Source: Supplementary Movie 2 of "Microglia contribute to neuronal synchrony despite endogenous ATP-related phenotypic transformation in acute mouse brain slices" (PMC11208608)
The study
The authors cut acute brain slices from mice, keep them alive in oxygenated artificial cerebrospinal fluid, and study microglia, the brain's resident immune cells, and their relation to neurons in the hours after cutting.

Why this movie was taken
It follows microglia live, alongside counts made in slices fixed at set times after cutting. The slice is 300 µm thick, from a CX3CR1+/GFP reporter mouse (about 80 days old), in which microglia carry GFP (shown in white). Confocal z-stacks (1 µm steps) were taken every 20 min for 6 h under continuous perfusion, starting about 1 h after cutting; the printed clock runs from 00:00 to 06:00 h. Single panel: a volume seen from the side (YZ view), inside a drawn box. The red dot appears to mark the cell body of the followed cell, as coloured dots do in the companion movie. The slice surface is not labelled; it is probably towards the top, but this is unsure. No scale bar; cell body diameter is about 12 µm.

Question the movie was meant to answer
How do the cell body and processes of a microglial cell behave over several hours in a cut slice?

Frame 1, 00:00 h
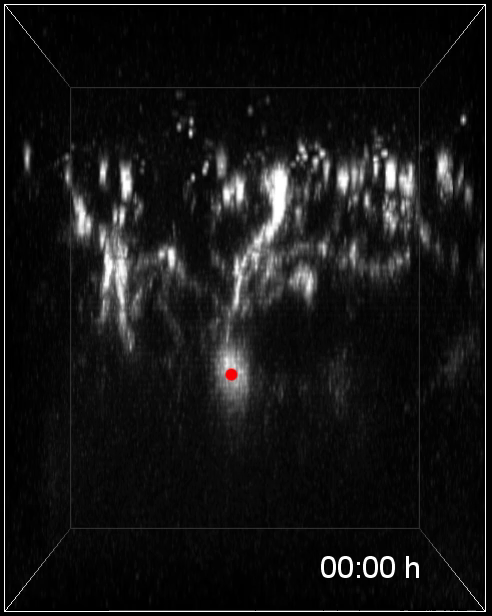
Microglia are the brain's resident immune cells, and in intact tissue each one keeps its cell body nearly still while fine, branched processes continually sample the surrounding neurons and synapses. Cutting a slice tears cells open. In other injury work, the ATP and ADP that leak out act on P2Y12 receptors and draw processes to the damage within minutes, whereas cell bodies move over hours, if at all. This movie asks whether the followed cell only reaches out or also moves its body.

About an hour after cutting, that cell already looks polarized. Its GFP-filled body lies deep, and one dominant process runs from it toward the probable cut face, starting thin and thickening into a bright, swollen end. Such an end would suit a process that has reached damaged tissue and is gathering membrane and cytoplasm there, though a second cell overlapping in this side view could add to it. Neighbouring processes also run along the depth axis, and bright GFP-positive endings and small fragments crowd one shallow layer, probably a shared response to the cut plus debris from severed microglia. Poorer axial resolution stretches these shapes, so the vertical alignment is partly optical. A single frame cannot show whether anything is moving yet.

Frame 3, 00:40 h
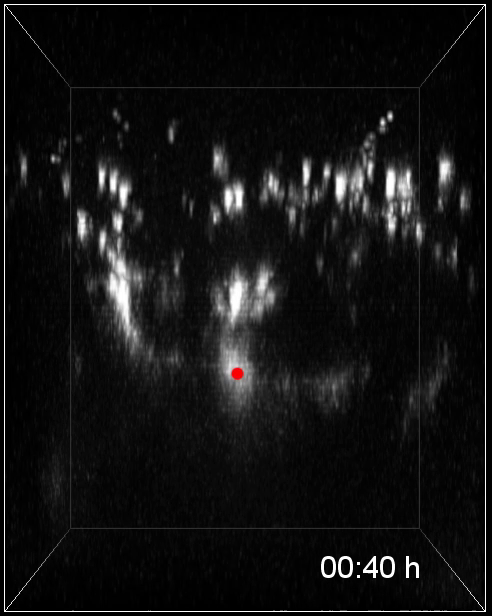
The followed microglial cell is pulling its dominant process back while its body stays put. The bright end withdraws inward by 00:20 with the thin shaft still joining it to the soma, then moves further in the next 20 minutes, a total of nearly four cell-body widths, leaving short, thick stubs just above the body. Nearby shallow spots sink by well under half a cell-body width, so focus drift or tissue settling cannot explain it. Only a few small, dim spots remain where the end had been; the process may have shed or uncovered fragments, but the bulk of it did not break off. The bright mass moves in largely intact, as if cytoplasm and membrane were being reeled in, though a second cell sliding inward remains possible.

This weakens my idea that the end was settled on damaged tissue. In inflammation, ADP-driven extension turns into retraction as P2Y12 falls and adenosine A2A receptors rise (PMC7290360). Blocking P2Y12 alone leaves ramification intact in slices, whereas blocking the potassium channel THIK-1 makes processes retract (PMC5783715). Which applies here is a guess, with actomyosin contraction probably supplying the force.

Much of the surrounding fine mesh also thins, while one neighbour keeps a thick process that reaches deeper. Faint processes become clearer at soma depth, perhaps a shift of growth inward.

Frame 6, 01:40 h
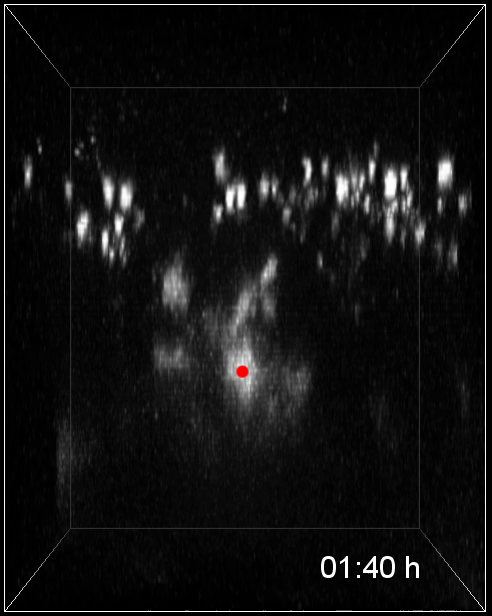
The followed microglial cell is now withdrawing its side branches toward a nearly still cell body. The thick process I assigned to a neighbour is probably one of them, since a faint strand joined it to this soma. By 01:00 its shallow tip has pulled free of the superficial layer, by 01:20 it is a short mass at soma depth, and by 01:40 that mass lies closer to the body. On the other side, the faint process also shortens to a stub, which weakens my suggestion of inward growth.

The surface-directed process is spared: it becomes a slanted arm that shortens slightly by 01:20, then bears a thin forked tip at 01:40. Retraction is therefore selective, perhaps through local loss of adhesion or of microtubule support while a preferred axis is kept.

The shallow spots stay put after the branch leaves, so many are probably severed fragments rather than living endings. The compact mass beside the arm could be another branch or a neighbouring cell.

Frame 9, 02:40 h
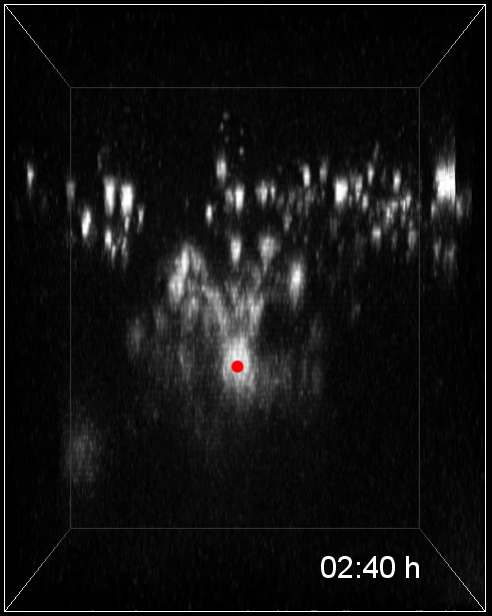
The followed microglial cell has switched from withdrawing to sending several processes toward the probable cut face. By 02:00 the spared arm is joined by a second, which makes a Y and ends just below the shallow layer. By 02:20 the Y has given way to a long arch on one side and shorter arms with swollen tips on the other, and by 02:40 the arch is shorter and another bulbous tip has risen on a thin stalk.

Such bulbous tips resemble the endings microglia extend toward ATP in other work, a movement that depends on P2Y12. Renewed growth suggests the cell can still be drawn outward, but it does not rule out falling P2Y12: receptors were not imaged, the study's own supplement reports rapid P2Y12 loss during incubation, and other slice work finds less P2Y12 message at 8 h than at 4 h (PMC11604457). A cell with fewer receptors could still follow a strong signal, or use another cue. Remaking its arms every 20 minutes suggests the cell is probing, perhaps for a foothold in the tissue above.

The arch meets the compact mass I left unassigned, so that is probably a branch of this cell, though overlap is possible. Lateral stubs fade at soma depth as the body edges slightly toward the arms, too little to call migration.

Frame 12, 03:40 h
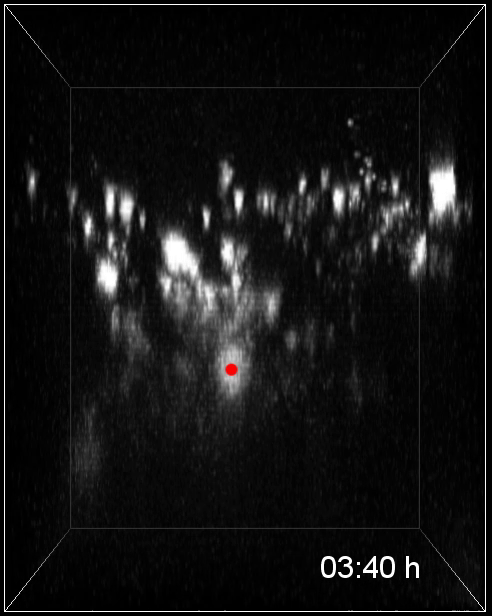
The followed microglial cell keeps its body in place while it concentrates more of its GFP-filled cytoplasm in the arms facing the probable cut face. At 03:00 it spreads a broad Y, and by 03:20 the longer arm has shortened and thin branches fan out above the body. By 03:40 one arm carries a large, very bright mass and a central process bears a bright tip nearer the shallow layer, while the opposite arm is short.

This looks like competition between arms, with actin growth and cytoplasm probably favouring one. Such loading of a leading process can precede body movement in migrating cells, but a neighbouring cell sliding into line could also explain so sudden a brightening.

The soma shows no net advance, so the slight shift I noted earlier was probably fluctuation. Nearby microglia are remodelling too. One compact GFP-positive structure gathers just below the shallow layer, and a far larger one, several cell-body widths away at the border of the imaged volume, swells within the layer, its brightest area more than doubling from 03:00 to 03:40. Building a bright shallow end is therefore probably a shared response. Transient bright objects above that layer fit loose debris in the bath, supporting the surface being on that side.

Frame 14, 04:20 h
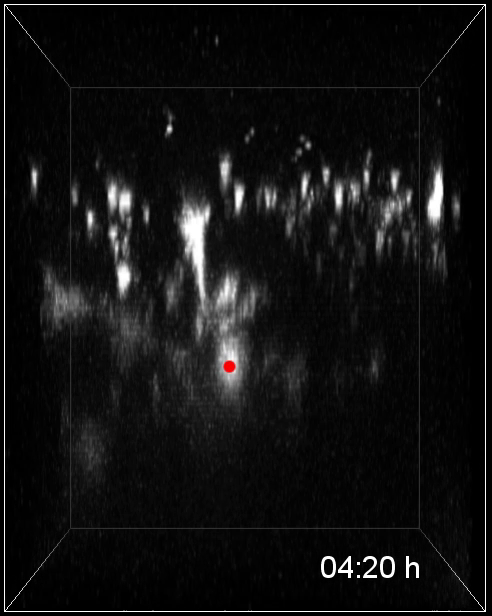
The followed microglial cell sends its favoured arm into the shallow layer while its body stays put. By 04:00 the bright mass has drawn out into a slanted process reaching almost to the soma, which supports its belonging to this cell. By 04:20 most of the arm's GFP signal is gathered in a broad end at the shallow layer, trailing a shaft that tapers back toward the soma. The other arms have shortened and a separate bright tip beside them has gone, consistent with one arm winning the competition.

The cell again has one process with a bright shallow end, as at the start, but this one leans the opposite way and meets the layer more than three cell-body widths from the first site. The cell has therefore not simply regrown its lost process; it has regained contact through a new arm, so the shallow zone as a whole probably still attracts it. Actin-driven spreading at the tip, with cytoplasm flowing along the shaft, could produce this shape. However, the end is about as large as a cell body, so a second microglial cell moving outward and trailing a tail remains possible. Scattering dims deeper parts, so brightness exaggerates the transfer. Loading the arm has not yet pulled the soma along.

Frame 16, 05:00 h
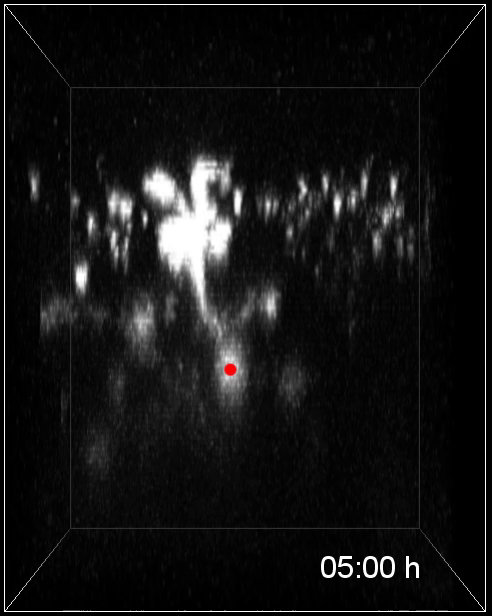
The followed microglial cell turns its favoured arm into a large, branching end within the shallow layer, while its soma stays at its original depth. By 04:40 the arm has advanced and thickened, and a thin strand now visibly joins its shaft to the soma. This strengthens the case for one cell, though a second microglial cell overlapping the arm could still supply part of so large a mass.

By 05:00 the end has spread into rounded lobes and two outward branches, one bulbous and one hooked around a dark gap. Fast, multidirectional spreading fits actin-driven protrusion fed by membrane and cytoplasm from the shaft. The tip has met a shallow GFP-positive spot that no longer stands apart, so the hook may be wrapping debris, but no uptake is resolved. Neighbouring spots largely hold position, which argues against drift.

The soma still extends a short opposite arm with a bright tip, so the winning arm has not abolished its competitors.

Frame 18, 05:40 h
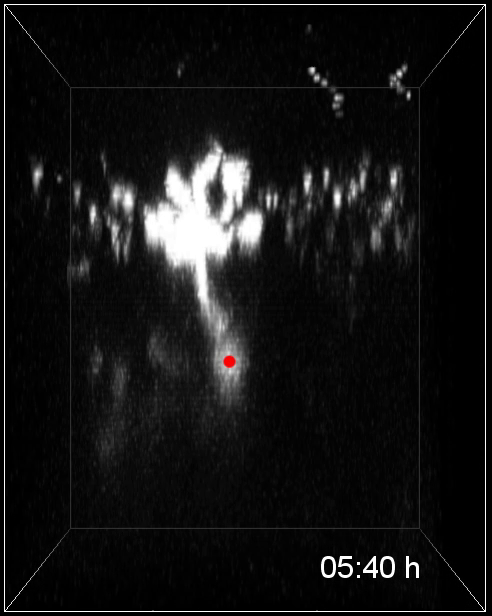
The followed microglial cell is now committing to a single arm, withdrawing its last opposing process while the end of the favoured arm keeps spreading through the shallow layer. At 05:20 three thick branches stand up from a broad base. By 05:40 the base has widened into more lobes, one branch sends a pointed tip just beyond the layer, and two others curve around a dark gap. The opposing arm thins and is gone by 05:40. Actin-driven protrusion probably continues at the end, perhaps using membrane and cytoplasm reclaimed from withdrawn processes. The loop could enclose debris, but overlapping branches would look the same.

Where the shaft meets the soma, it is now thicker and continuous, which strengthens the single-cell reading. In other migrating cells, such swelling can precede movement of the nucleus. However, the soma's small outward shift is nearly matched by the shallow spots, so it is probably mostly tissue or stage drift.

A bright neighbouring structure between soma depth and the shallow layer disappears by 05:40 while dimmer ones show deeper, perhaps another inward retraction. A dim, cell-body-sized structure deeper still has crept about one cell-body width toward the followed cell since 02:00, more than the shallow spots shifted, so a neighbouring body may be moving.

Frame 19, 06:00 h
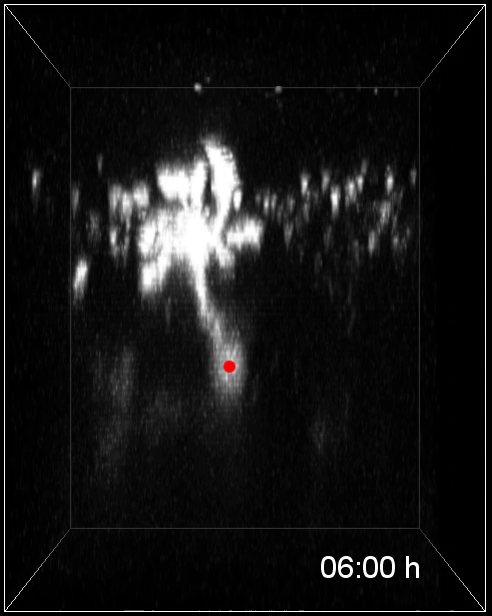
The followed microglial cell ends the recording still remodelling its surface-directed end, with its body anchored at depth. The compact mass at 05:40 has opened into more separate arms: one thickens into a curved branch reaching just past the shallow layer, while a lobe on the opposite side now extends back toward soma depth. Actin-driven protrusion in some arms and retraction in others probably shares out the same membrane and cytoplasm. The loop has become a narrow slit between branches, which weakens my suggestion that it enclosed debris.

The shaft still tapers continuously into the soma, supporting one cell, although a second microglial cell could still contribute to the mass. The soma's slight outward shift has reversed, so the swollen shaft base did not herald visible body movement by 06:00. Over six hours, this cell withdrew its first processes, grew a new arm to a different part of the shallow layer and elaborated its end, without clear net migration. A neighbouring GFP-positive structure just below the layer is bright again after dimming at 05:40. It lies at the border of the imaged volume, so it may be remodelling or simply passing in and out of view.

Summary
Microglia can survey or respond to injured tissue by remodelling their processes while the cell body stays put. This followed cell did so in three phases. At 00:00 it already had a thick process with a bright end reaching the shallow layer, probably near the cut face. By 00:40 it had pulled that process in, and by 01:40 its side branches too, keeping one short arm. From 02:00 to 03:40 it rebuilt several surface-facing arms every 20 minutes or so, as if probing. From 04:00 one arm dominated: it reached the shallow layer by 04:20, more than three cell-body widths from the first contact, branched there by 05:00 and was still reshaping at 06:00, after the opposing arm had gone (05:40). Actin-driven protrusion, contraction and cytoplasmic flow probably did this, with damage signals such as ATP a plausible guide, but none was measured. A second cell could have supplied part of the bright mass, especially before a continuous shaft was visible.

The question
The movie answers partly. Processes are highly dynamic: they retract (00:00 to 01:40), re-form as competing arms (02:40, 03:40), then favour one large, branched end at a new site (05:00, 06:00). The cell body stays deep and does not travel along its arm. My "no net migration" needs one refinement: between 00:00 and 06:00 the gap between soma and shallow layer narrows by roughly one cell-body width. More of this comes from shallow spots sinking than from the soma rising, so tissue compaction or drift could explain it as well as slight soma movement. Staying put is not the rule: in the companion movie a cell first spreads swollen ends under the marked surface, then its body moves more than 20 µm, mostly after 03:20. Here, too, a dim neighbouring structure, probably a deeper cell body, shifts about one cell width sideways between 02:00 and 05:40. One side view cannot show what is typical, or whether the followed body moves later.

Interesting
First, the cell dismantled its arbor before rebuilding it in a surface-facing direction. Several cells in the study's third movie likewise lose their long branches by about 02:20 and then grow short, thick or knobbed ones. This could be a reset from surveillance to an injury state, or a reaction to imaging; branch loss with time in slices that were fixed without live imaging (PMC11604457) favours the first. The sequence is clear, its cause unknown. Test it with P2Y12, A2A or THIK-1 blockers, and vary laser dose and imaging start.

Second, many small shallow GFP-positive spots persist for six hours, including away from the new end, and a few remain where withdrawn processes had been. They are probably severed or shed microglial fragments, implying slow local clearance; I am moderately confident. Staining for membrane integrity, phosphatidylserine and lysosomes would separate fragments from living endings and detect uptake.

Third, the final end looks larger and brighter than the soma. The cell may have moved much of its cytoplasm outward, perhaps preparing to move its nucleus, but a second cell and dimming of deep signal remain alternatives. The companion cell, seen from above, carries similar swollen ends on branches that lead back to one soma, which makes the one-cell reading likelier. I am still unsure. Sparse multicolour labelling with a nuclear marker, followed for longer than six hours, would decide.

